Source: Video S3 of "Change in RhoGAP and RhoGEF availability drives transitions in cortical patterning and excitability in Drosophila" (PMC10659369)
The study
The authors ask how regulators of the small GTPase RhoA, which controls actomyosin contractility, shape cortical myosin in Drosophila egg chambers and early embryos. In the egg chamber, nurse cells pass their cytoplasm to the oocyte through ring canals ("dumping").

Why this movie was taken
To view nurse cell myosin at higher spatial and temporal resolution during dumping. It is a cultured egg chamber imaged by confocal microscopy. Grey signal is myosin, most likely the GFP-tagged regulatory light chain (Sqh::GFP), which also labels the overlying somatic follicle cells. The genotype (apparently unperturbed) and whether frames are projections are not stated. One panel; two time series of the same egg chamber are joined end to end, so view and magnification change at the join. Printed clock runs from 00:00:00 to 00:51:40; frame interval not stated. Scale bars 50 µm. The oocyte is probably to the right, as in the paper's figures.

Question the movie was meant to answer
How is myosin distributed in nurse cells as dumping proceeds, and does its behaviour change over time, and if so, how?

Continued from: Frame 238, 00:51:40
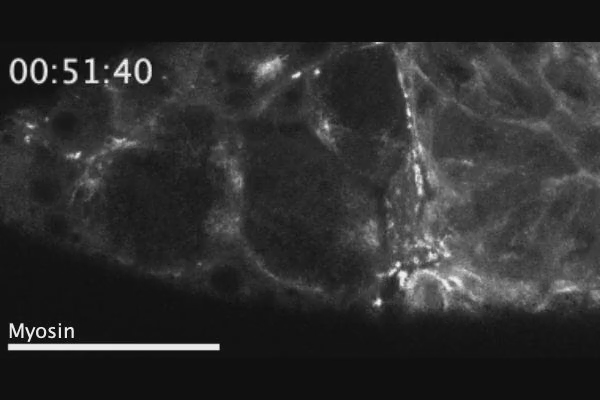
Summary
Nurse cells push cytoplasm through ring canals into the oocyte. Earlier work attributes early flow to pressure differences and completion to cortical actomyosin waves.

Here the large nurse cells begin smooth, with sparse, even myosin (00:00:00). Brief local spots appear on the posterior-most cell's flank at about 00:06:36 and 00:08:36. From about 00:12:24 the middle cell sends myosin waves from base to anterior flank about every 3 minutes, and the posterior-most cell joins by 00:14:36. From about 00:21, whole-cortex pulses round and shrink the cells, then relax; by 00:26 the middle cell's waves run the other way, flank to base. The anterior cells recruit myosin repeatedly from about 00:30 and around most of their rim by 00:39:16.

Individual deformations largely reverse, but the nurse cells shrink overall. The compartment shortens from about 140 to 120 µm and the middle cell narrows from about 46 to 38 µm by 00:17:00, before strong pulsing. The anterior tip then leaves the view. In the second recording the nurse cell row spans about 91 µm at 00:39:16 and 74 µm at 00:50:40. This fits substantial emptying before and during the waves, although one section cannot give volume and flow is not visible.

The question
The movie answers the descriptive question clearly. Nurse cell myosin is initially a thin, fairly uniform cortical rim (00:00:00). It forms local, short-lived spots (00:06:36–00:10:00), then weak waves travelling at roughly 15–20 µm per minute (00:12:24–00:17:00), then recurring waves, crescents and meshes that deform the cells (from about 00:21, plainly at 00:30:48). The closer series resolves these as arcs and crescents moving around cortices (00:39:16–00:51:40; for example 00:44:40). The study's germline-only myosin movie shows similar moving arcs, so they belong to nurse cells. Shrinkage before strong waves supports a two-stage process.

It answers the mechanism only partly. RhoA activity, pressure and transfer to the oocyte are not measured, so wave-driven transport is inferred. In frog and starfish, a Rho GAP chases Rho waves and helps make the cortex excitable (PMC9206115), a plausible model here. Section shifts and follicle cells blur some patterns, and the join hides part of the anterior cells' transition.

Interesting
1. Waves start in the middle and posterior cells about 15 minutes before the anterior ones brighten. In the study's Ect2 movie this RhoA activator likewise leaves nurse cell nuclei at the posterior first, so its release may set the onset; cell size or shrinkage could too. Confidence is moderate, since focus changes could mislead. Imaging Ect2 and myosin together in many chambers could test it.

2. Neighbours keep different time. Mesh in the middle cell recurs about every 3 minutes, stretching to about 4 late on; in the posterior-most cell it recurs about every 2.6 minutes at 00:27–00:35 and about 3 later. Unequal clocks would make them drift between alternation and overlap. Confidence is high for the varying phase, low for any coupling. A RhoA sensor with tracer particles, then optogenetic RhoA activation in one cell, would test it.

3. Clefts between nurse cells widen and fill with hazy material containing dark ovals, probably stretched follicle cells and their nuclei (compare 00:00:00 with 00:30:48). These cells may passively fill space or help squeeze nurse cells. Confidence is moderate for identity, low for function. A follicle membrane and nuclear marker, plus follicle-specific myosin knockdown, could distinguish these.

